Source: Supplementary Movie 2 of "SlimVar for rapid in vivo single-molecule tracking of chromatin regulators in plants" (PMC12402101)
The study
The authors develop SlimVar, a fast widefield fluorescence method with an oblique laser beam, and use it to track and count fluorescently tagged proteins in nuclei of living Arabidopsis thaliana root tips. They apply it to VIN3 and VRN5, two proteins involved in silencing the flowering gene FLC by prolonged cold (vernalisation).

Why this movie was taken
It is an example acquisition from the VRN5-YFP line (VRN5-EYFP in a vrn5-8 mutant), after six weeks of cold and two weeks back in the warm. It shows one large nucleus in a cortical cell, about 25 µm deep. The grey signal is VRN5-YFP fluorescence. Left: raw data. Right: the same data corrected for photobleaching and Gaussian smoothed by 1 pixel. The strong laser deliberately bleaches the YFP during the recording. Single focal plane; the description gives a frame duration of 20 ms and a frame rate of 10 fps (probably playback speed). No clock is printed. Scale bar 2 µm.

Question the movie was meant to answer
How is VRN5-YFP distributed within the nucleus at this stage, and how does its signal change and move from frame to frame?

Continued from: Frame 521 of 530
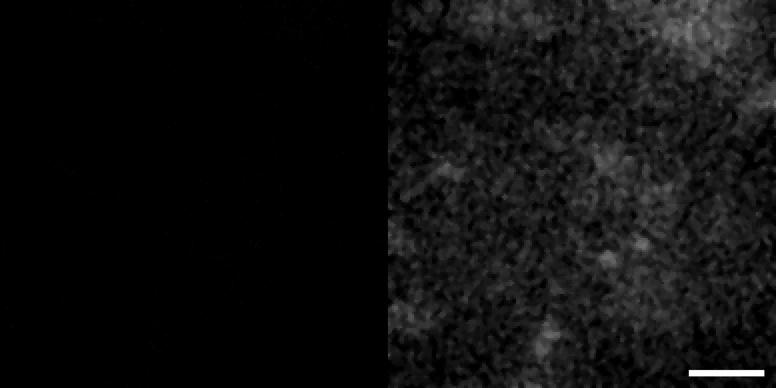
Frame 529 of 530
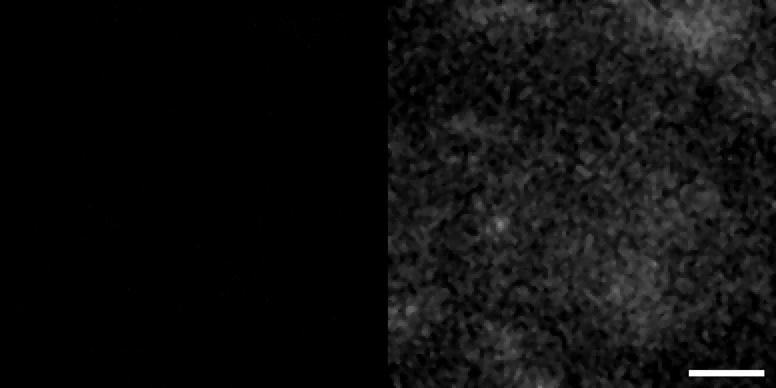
VRN5 ends the recording as it has behaved throughout: mostly mobile, with a few assemblies slowed locally. The pair and elongated patch from frame 521 weaken or shift by about 0.5 µm in one frame, then are lost by 524. Across the nucleolus, a weak peripheral patch becomes an intense spot at the same place at 522, then is gone; it may have come into focus or regained fluorescence.

Two compact assemblies hold for two frames. One beyond the flank, near the nuclear periphery, stays within 0.1 µm over frames 523–524 and is lost by 525. Another, across the nucleolus and faintly visible in the raw data, does so over 524–525, with a faint remnant at 526. Brief chromatin binding ending in bleaching or release would fit both. The diffuse signal about 0.4 µm from the second at 528, compact again by 529, could be the same assembly or another.

By contrast, toward the flank's outer side, spots step by about 0.9, 0.6 and 0.4 µm per 20 ms from frame 524 to 527, as expected of diffusing VRN5 or successive arrivals. The flank's smooth band remains, as do the spot-free patches outside the nucleus, so I cannot say how much of it is a VRN5 pool.

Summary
VRN5 helps PRC2 silence chromatin, including FLC after cold. In this cortical-cell nucleus, VRN5-YFP first fills the nucleoplasm but is depleted from a rounded region that is probably the nucleolus (frame 1, 0 s). The laser leaves about a third of the raw signal after 40 ms, much too fast for protein loss, so VRN5 is presumably still there. As the lit pool thins (0.1–0.5 s), submicrometre assemblies emerge. Most leave their places within 20–40 ms, but about a fifth to a quarter of clear spots have a counterpart within 0.15 µm one frame later, against under 1% expected by chance. A few hold far longer: about 200 ms at frames 140–151 and 428–438, and 80–140 ms at 93–98, 236–242 and 472–477. One site at the nuclear edge lights up in five bouts between frames 350 and 402 (about 1 s). Spots avoid the nucleolus to the end, even when diffuse signal no longer outlines it. The picture is a mostly mobile VRN5 population with a minority briefly held, probably on chromatin; bleaching, blinking and defocus hide how long binding really lasts.

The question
The movie answers this fairly well for one nucleus. VRN5 is nucleoplasmic, uneven and excluded from the probable nucleolus: roughly one tenth of the spots expected there by area are found. A smooth band along one flank stays prominent (frames 61, 323), but it does not move and bleaches more slowly than the surrounding nucleoplasm, at a rate nearer to the spot-free patches outside the nucleus, so autofluorescence or uneven illumination probably contributes. Signal change is clear: raw fluorescence collapses by frame 3, then declines more slowly as discrete spots emerge. Movement is shown in part: some spots are nearly stationary for many consecutive frames, while others are lost or displaced within 20 ms. Identities of the moving ones are not secure, so bound fractions and copy numbers need tracking across many nuclei. FLC is unlabelled.

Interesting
1. VRN5 assemblies avoid the probable nucleolus for the whole recording. I am confident of this, less so of the flank band's meaning. Co-imaging fibrillarin and histone markers, with untagged nuclei as an autofluorescence control, would test both.

2. Some sites light up repeatedly (frames 350–402; 418–423 and 429–430). One chromatin-held assembly may blink, or a site may capture VRN5 repeatedly. I am confident of the recurrence, not of its cause. Other work finds that VRN5 assemblies do not need its VEL domain, and reports that those above ten molecules colocalise more with FLC as a result of vernalisation (PMC7618248). FLC labelling and VRN5 unable to bind PRC2 would therefore be more telling tests than a VEL mutant.

3. Bright spots still appear late (frames 193, 477–499), after severe bleaching. VRN5 with lit tags may enter focus, or YFP may recover from dark states, as eYFP does blink and switch back on (PMC4571581). I am confident that spots appear, not why. Fixed nuclei would reveal recovery without diffusion, and a photostable tag would test exchange.

